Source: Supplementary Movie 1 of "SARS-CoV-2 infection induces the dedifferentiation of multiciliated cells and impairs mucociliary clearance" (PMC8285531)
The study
The authors grow primary human bronchial epithelial cells at an air/liquid interface into a reconstructed epithelium with ciliated, goblet and basal cells, expose it to SARS-CoV-2 or mock-treat it, and examine its structure and function.

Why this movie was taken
It is the uninfected (mock-treated) sample of a mucociliary clearance assay; a companion movie shows an infected sample. Polystyrene beads, 30 µm by the paper's description, were placed on the apical surface and filmed in brightfield at 37 °C; the assay was done 7 days after infection or mock treatment. There is no fluorescent marker. The first half of the movie shows the beads (dark round objects) on the epithelium; the second half shows the computed bead tracks, colour-coded for speed (blue low, red high; colour bar at lower right, units not printed). Pictures were taken every 2 s for 1 min. Scale bar 30 µm; a clock is printed at lower right in the first half.

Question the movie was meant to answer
Do beads on the surface of a mock-treated epithelium move, and if so, how fast, in which directions, and how alike are their paths?

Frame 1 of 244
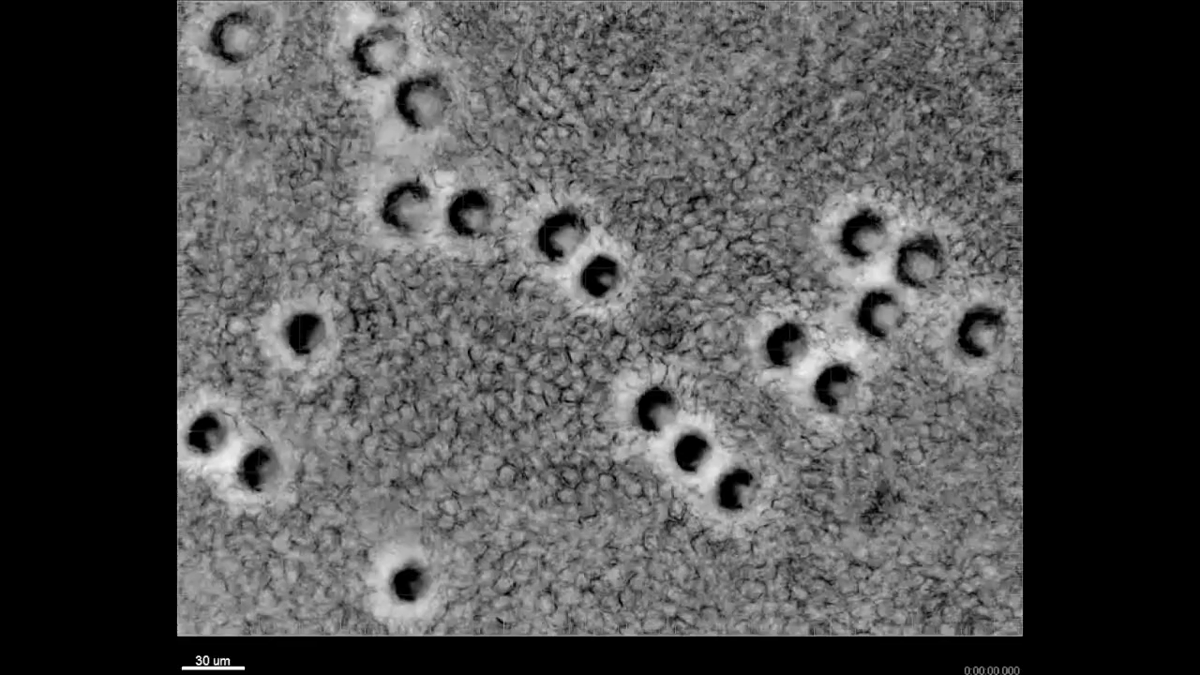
The mock-treated bronchial epithelium forms a continuous pavement of tightly joined cells, each apex roughly 10 µm across by the scale bar, with no obvious gap or detached cell. In airway epithelium generally, multiciliated cells beat hundreds of motile cilia per cell, driven by axonemal dynein, in a thin liquid layer. Goblet cells secrete the mucins that trap particles, and basal cells beneath renew both. Transport depends on more than beating: neighbouring cells must share a beat direction, through planar polarity and hydrodynamic coupling, and the fluid and mucus must be hydrated enough to move. Cilia are not resolved here, and brightfield outlines alone do not tell ciliated from goblet cells.

About twenty beads rest on this surface as passive cargo, each spanning several cell apices, so their motion will average the push of many cilia and the pull of any mucus. Several lie in pairs or short rows; shared mucus, capillary attraction or earlier flow could each have gathered them. At time zero, this single frame shows an intact sheet loaded with cargo but cannot show whether it is transporting. Parallel bead paths at similar speeds would indicate coordinated clearance, swirls would suggest only local alignment, and stationary beads would suggest weak beating or stuck mucus.

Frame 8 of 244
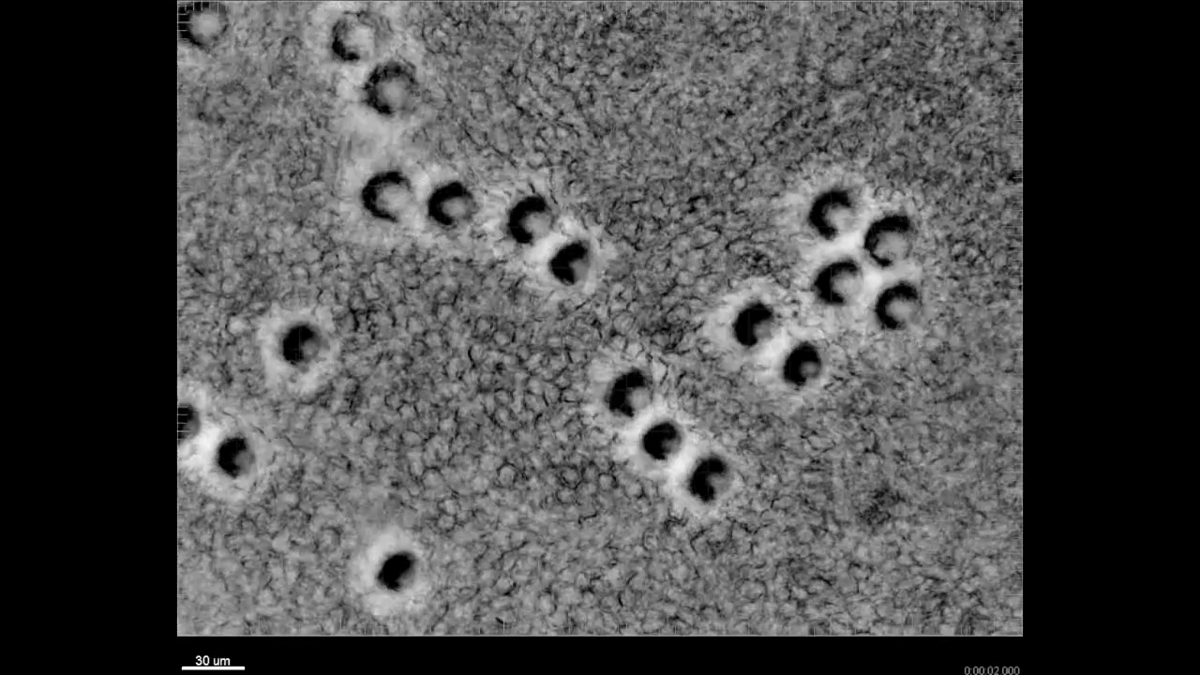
The mock-treated epithelium is transporting its cargo: within the 2 s on the printed clock, nearly every bead has shifted the same way, up and to the left, while landmarks in the cell pavement stay put, so this is surface transport, not stage drift. Most beads covered about 8–19 µm (roughly 4–9 µm/s). Such agreement across hundreds of cells fits ciliated cells beating in a shared direction, though the beats themselves are unresolved.

Transport is not uniform. The rightmost bead moved about 40 µm and closed on the neighbouring group until about 30 µm, one bead diameter, separated their centres; faster local flow, capillary attraction or tension in shared mucus could explain this catch-up. One solitary bead crept only about 6 µm, roughly across the main stream, perhaps held by mucus or lying over poorly aligned cilia. Several pairs and the row of three also keep about 30 µm between centres, so they probably travel in contact, held together by capillary attraction or mucus. Nearly all beads shifted little in the first second and more in the second, a simultaneity that may reflect frame timing more than ciliary acceleration.

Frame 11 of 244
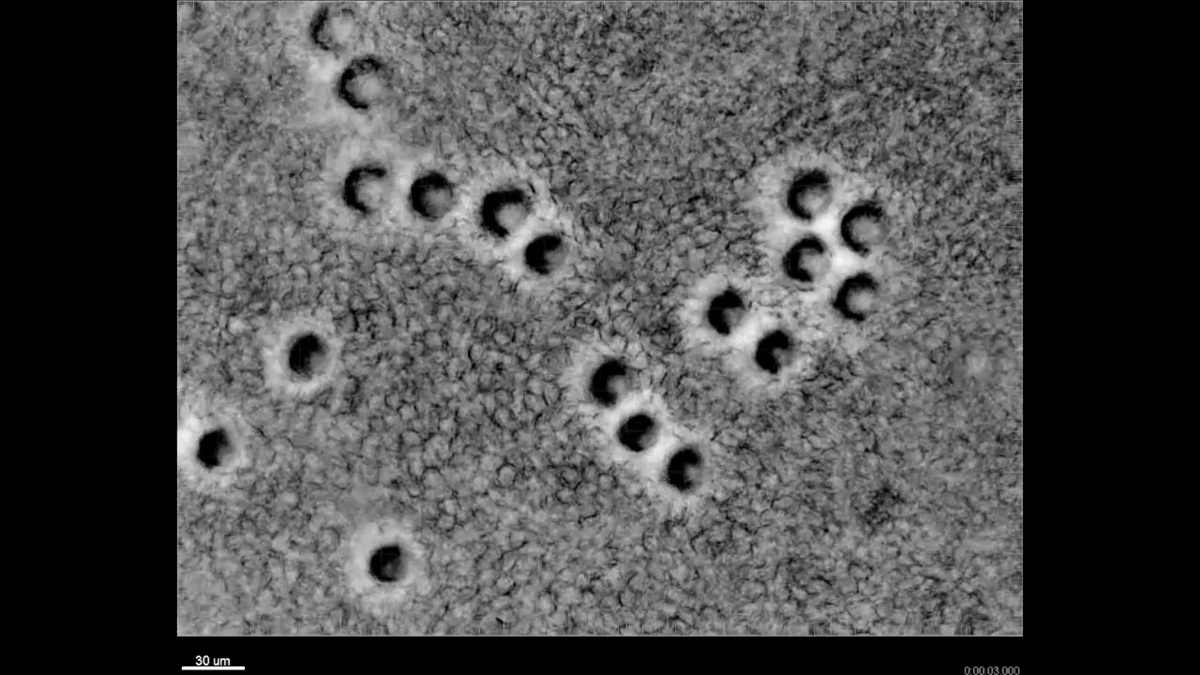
The ciliated epithelium keeps clearing its cargo: in one clock second most beads travel another 10–15 µm up and to the left over a stationary pavement, and two at the left side have been carried out of view. This pace exceeds the earlier 4–9 µm/s average, which included the near-still first second. If pictures were really 2 s apart, all these speeds would halve.

Drive differs by region. The four-bead group on the right moves about 14–20 µm, its lower beads fastest. It turns slightly yet nearly keeps its spacing of about 30–35 µm, as expected if touching or nearly touching beads slide around one another in a shearing flow; a shared mucus or liquid film may help hold them together. Beads farther left mostly move 10–12 µm, and the lowest bead only about 6 µm.

The slow solitary bead now moves about 6 µm down and to the right, against the stream. Because it moved, it is not firmly stuck; a local eddy over misaligned cilia or elastic mucus recoil could explain the reversal.

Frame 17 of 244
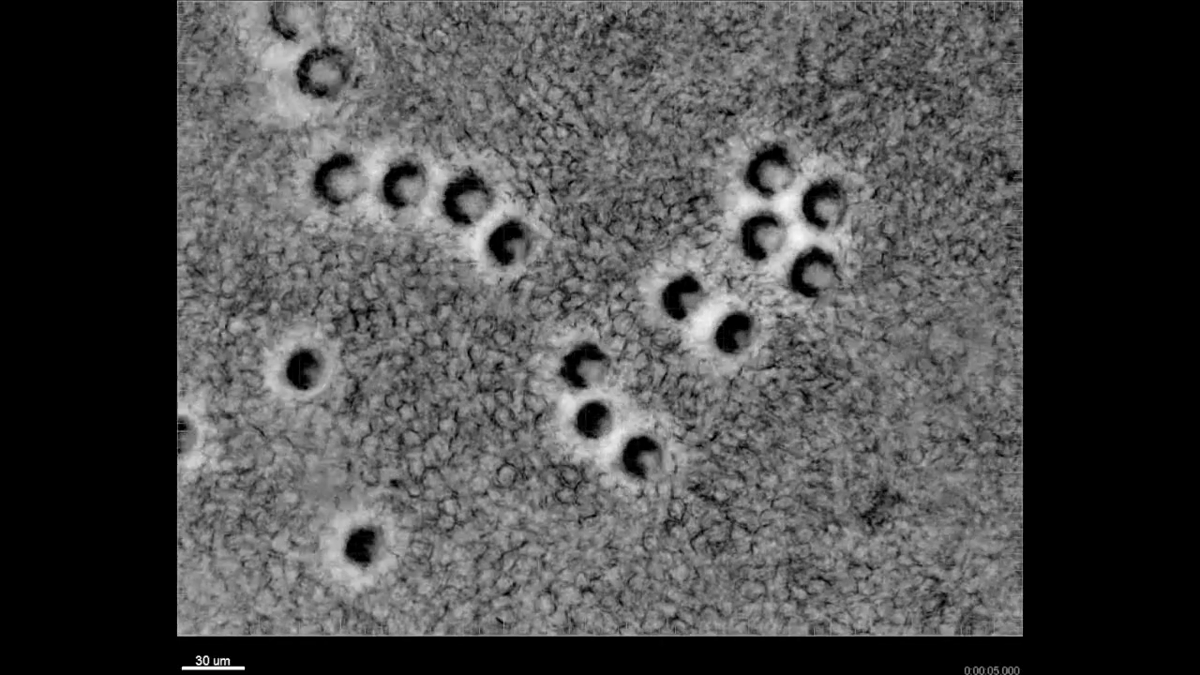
The epithelium sustains directional clearance: over two clock seconds most beads are carried another 14–24 µm up and to the left (about 7–12 µm/s) across a pavement that stays put. Nearly all move only about half as far in the first second as in the second. A shared stop-and-go across such distances again points to frame timing rather than to cilia speeding up together.

Local differences in flow now rearrange the cargo. In the row of three, the lower two beads travel about 22 µm but the upper only about 15 µm, so the row turns and bends while its spacing stays at 27–30 µm, about one bead diameter. This is consistent with flow shear rolling touching beads around one another. Near the upper left, two trailing beads close on a slower pair to about one bead diameter, making a more evenly spaced chain of four; mucus or capillary attraction may help.

The solitary bead drifts about 7 µm, mostly downward. A second interval off the main stream makes brief elastic recoil less likely and favours a local eddy, probably over misaligned cilia.

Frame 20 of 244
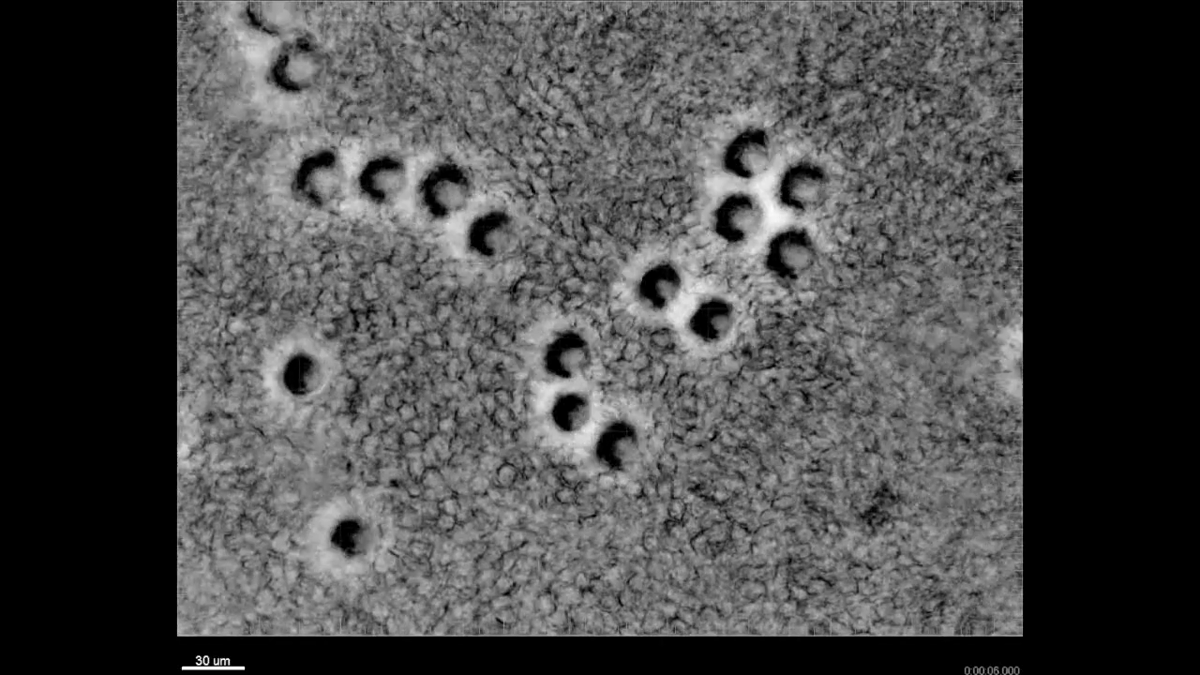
The epithelium keeps carrying its cargo without any sign of fatigue: in one clock second most beads travel about 10–15 µm over an unmoving pavement. The bead at the left edge has left the field, and a bright halo at the right edge suggests another is arriving from upstream.

The shared direction bends across the tissue. The four-bead group heads steeply up and to the left, the pair and the row of three less steeply, while the leading beads at upper left move almost straight left. A gradual turn over a few hundred micrometres probably reflects slowly changing ciliary alignment among neighbouring cells, though a curving mucus sheet could also steer the beads.

The chain of four and the row of three keep about one bead diameter between neighbours, so the cargo can turn without parting; contact between beads is enough to explain this, with or without a linking film. The solitary bead moves only about 3 µm, no longer rightward, which fits an eddy or weak local drive equally well.

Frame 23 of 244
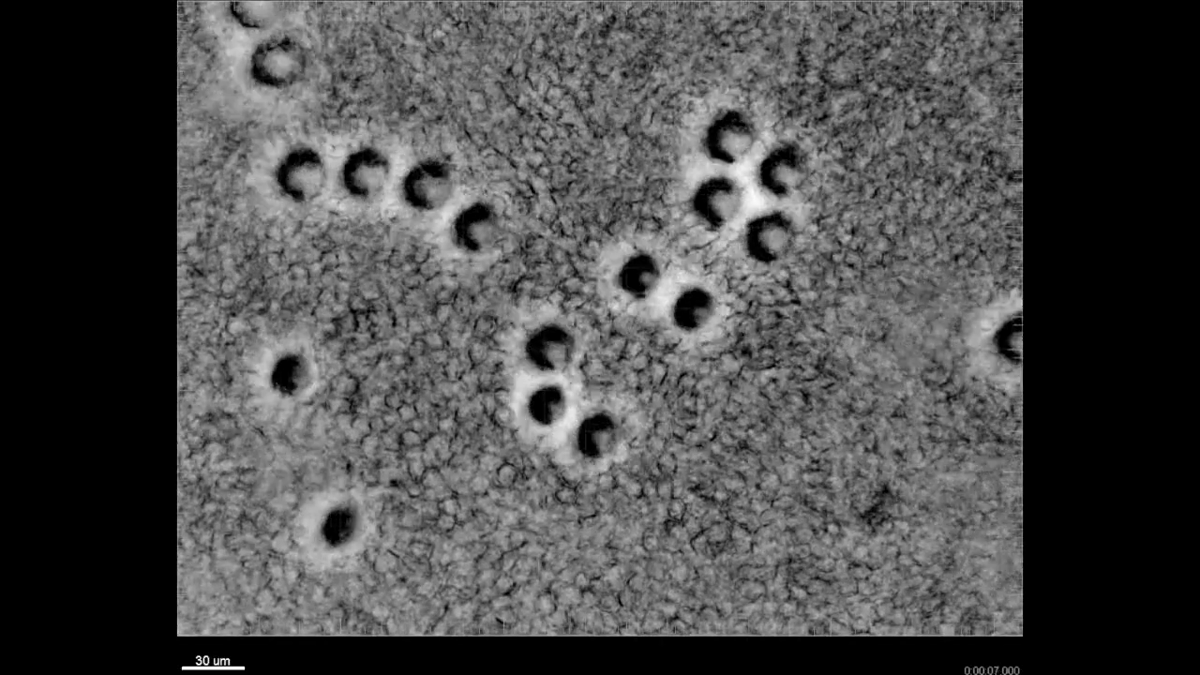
The epithelium continues steady clearance, and its drive now shows a gradient along the stream: in one clock second the four-bead group moves about 12–13 µm, the pair about 10–11 µm and the downstream chain of four about 8–9 µm. This probably reflects fewer, weaker or less aligned cilia, or thicker mucus, downstream. The bead arriving at the right edge confirms that the transport field extends beyond the imaged cells.

Within the row of three, the middle bead moves about 12 µm but the upper only about 10 µm, so the row bends further into an L while neighbours stay 27–30 µm apart. Touching beads pivoting under local shear would do this.

The solitary bead at the left now moves about 5–6 µm left, roughly with the stream, after opposing it earlier. It may have rounded a small eddy, but its turn also weakens the idea of a fixed opposing ciliary drive there; weak, fluctuating flow is as plausible.

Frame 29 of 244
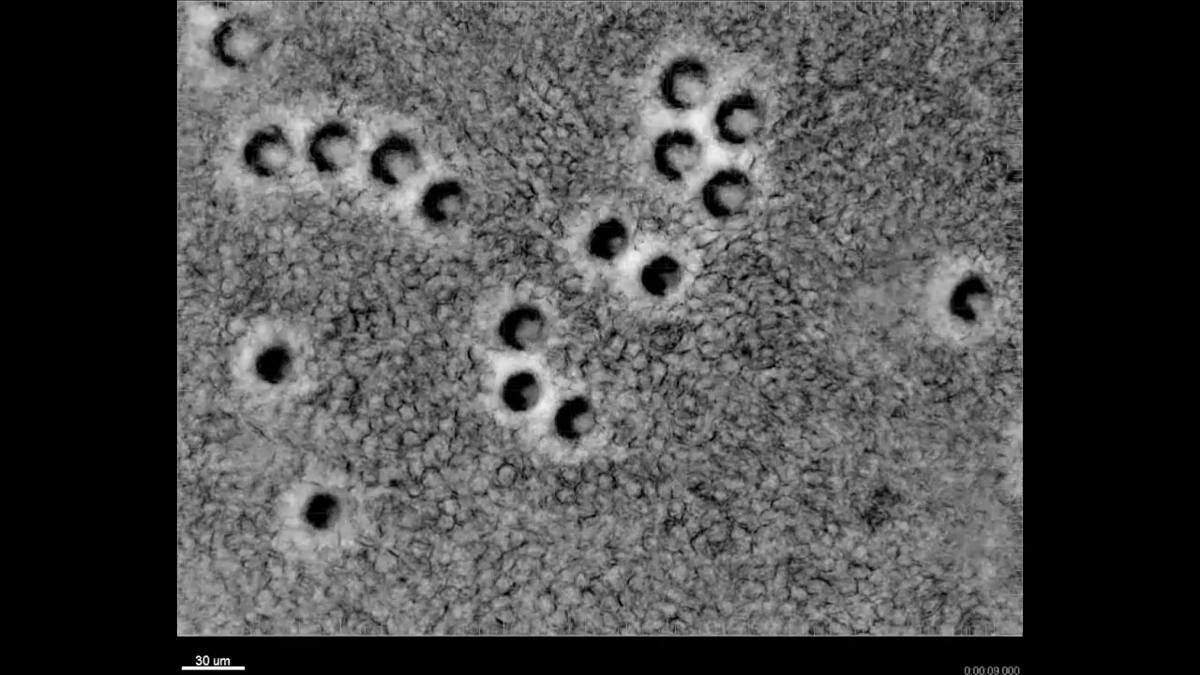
The mock-treated epithelium keeps clearing its cargo, in two very unequal seconds. In the first, nearly every bead moves about half its usual step, which points to frame timing; in the second most move farther than before, especially in the upper right lanes. Over both, the four-bead group and the newcomer upstream travel about 29–34 µm, the pair about 22 µm, the row of three 13–16 µm and the two lone beads at lower left only 8–11 µm. The chain of four, at about 20 µm, now outpaces the row upstream of it, so drive varies mainly across the stream. Ciliary density, alignment or mucus thickness probably varies from one lane to the next; these outlines cannot say which.

Nearly all headings also swing some 15° steeper together over a still pavement. In culture, cilia turn by 35–40° at most over a day (PMC7242329), so a shift in the shared liquid or mucus fits better than ciliary realignment.

The gradient strains the cargo: the four-bead group lengthens by a few micrometres, and the row's upper bead begins to part from the middle one, from 30 to about 32 µm. The once-opposing solitary bead follows the stream for a second interval, arguing against persistently reversed cilia beneath it.

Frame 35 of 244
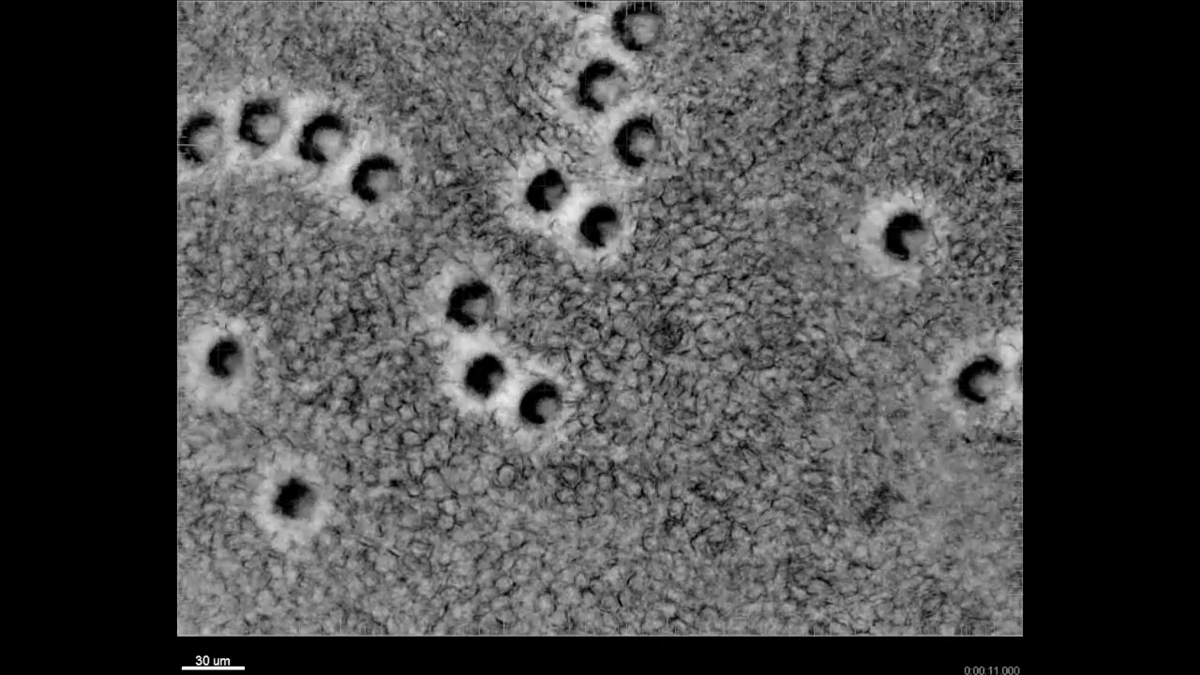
The epithelium now clears its cargo faster in most lanes. Over two clock seconds the pair travels about 36–38 µm, the chain of four 32–36 µm and the four-bead group about 50–65 µm, while the pavement stays put. These roughly 18–20 µm/s compare with 13–16 in the last second before, since the earlier two-second average contained a shared half-step. The true gain is therefore about a quarter for the pair and chain, and the lower-left lone bead, at about 16 µm, gains nothing. Such unequal change argues for altered local drive beyond frame timing; faster beating, thinner mucus or relieved drag are possible, but none is resolved here.

The lane-to-lane gradient shears the four-bead group into a zigzag: its two right-hand beads separate from about 36 to 54 µm, while adjacent beads along the zigzag stay about one bead diameter apart. The cargo behaves as touching beads sliding past one another, not as a rigid plug. In the row of three, the once-lagging upper bead now outpaces the others.

The solitary bead moves about 23–25 µm with the stream, further evidence against fixed reversed cilia. New beads keep arriving from upstream.

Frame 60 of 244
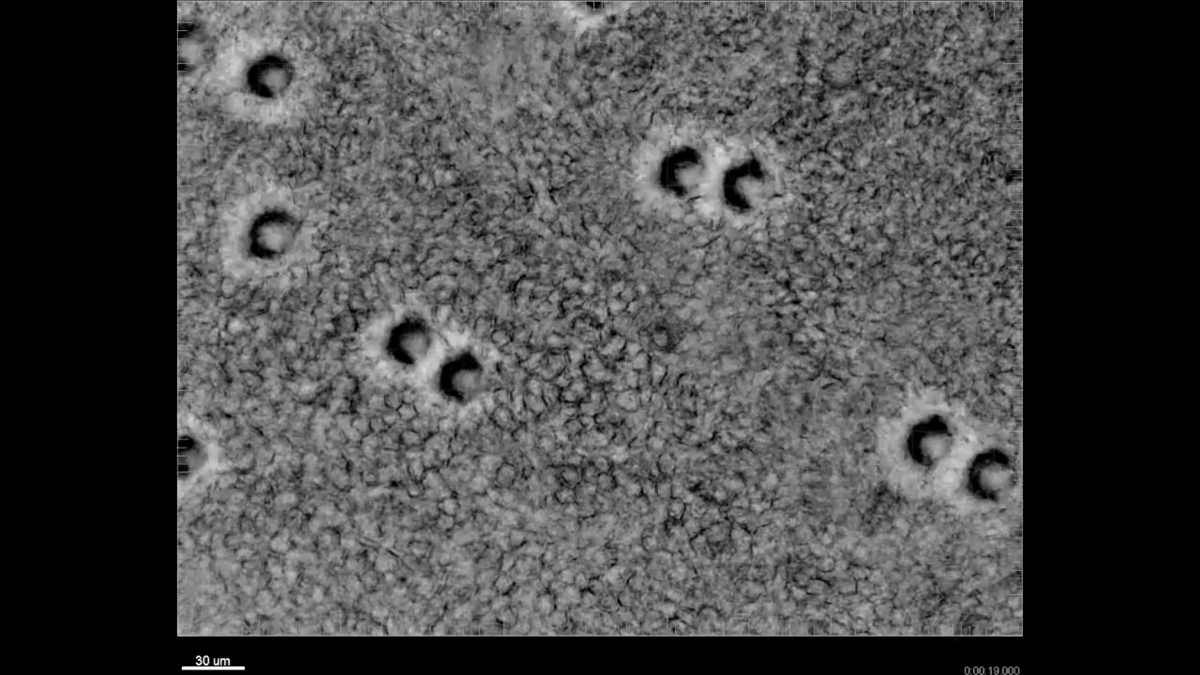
The ciliated epithelium has cleared most of its original cargo, but shear between transport lanes now exceeds what holds some beads together. Over eight clock seconds the middle pair travels about 170–185 µm and the upstream newcomer a similar distance (roughly 21–23 µm/s), while the lower two beads of the row of three cover only about 40 µm (5 µm/s). Their upper neighbour, in faster flow, goes about 100 µm and leaves them, its separation growing from about 37 to 86 µm. Whatever held those two beads in contact has yielded, whereas the lower two, in equal flow, stay about 30 µm apart, one bead diameter.

Those two also slow in the second half while the middle pair does not, so the cause is local: weaker or misaligned cilia, or sticky mucus. The lone bead farther down covers more, about 54 µm, so drive does not simply decline toward the lower left.

The solitary bead, chain and four-bead group have left downstream, and a new pair enters at lower right, so transport through this patch continues.

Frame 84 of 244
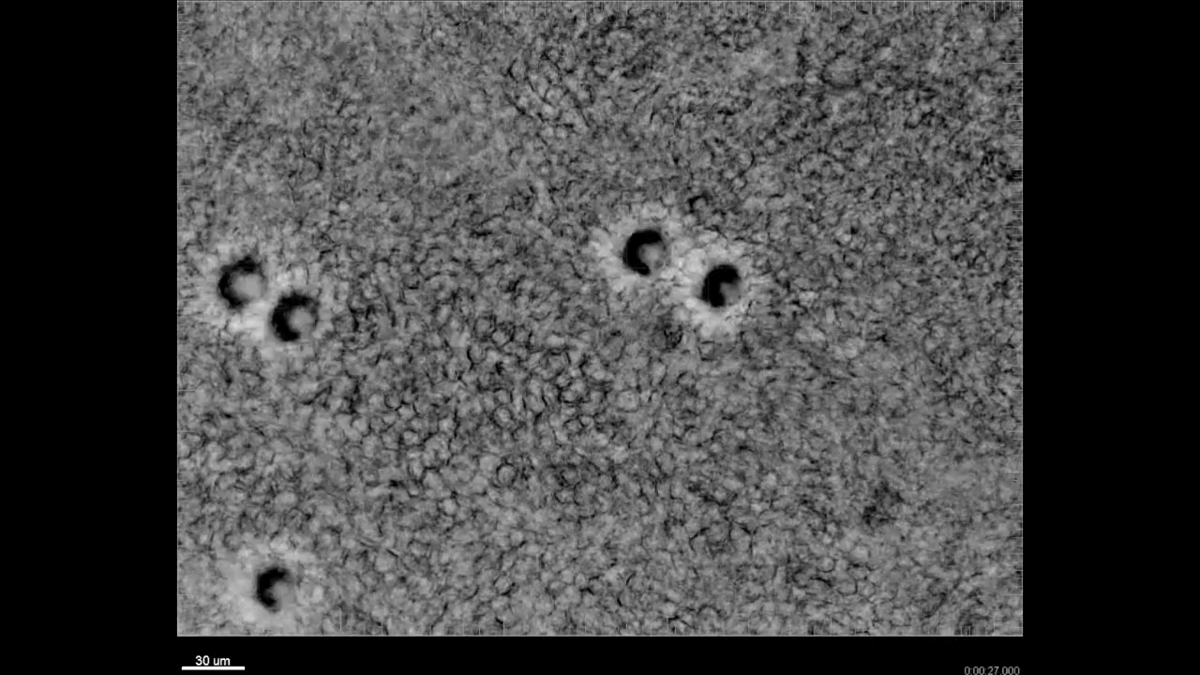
The epithelium frees its slowest cargo: the lower two beads of the former row of three advance only about 6 µm/s for the first four clock seconds, then speed up to roughly 15 µm/s. The pair crossing from lower right keeps about 20 µm/s overall, so uneven frame timing cannot explain the change. The beads sped up after advancing only about 20 µm, so they may have passed off a small patch of weak or misaligned cilia, or pulled free of sticky mucus. Either way, the earlier slowing was not permanent trapping. They stay about 30 µm apart.

The crossing pair stretches from about 33 to nearly 50 µm, then draws back to 40 µm. An elastic mucus link would do this, but so would flow that speeds up and then slows along their path.

The upper pair and the separated upper bead leave downstream, while another bead enters at lower left at about 10 µm/s. Clearance continues across the patch, still in a largely shared up-and-left direction.

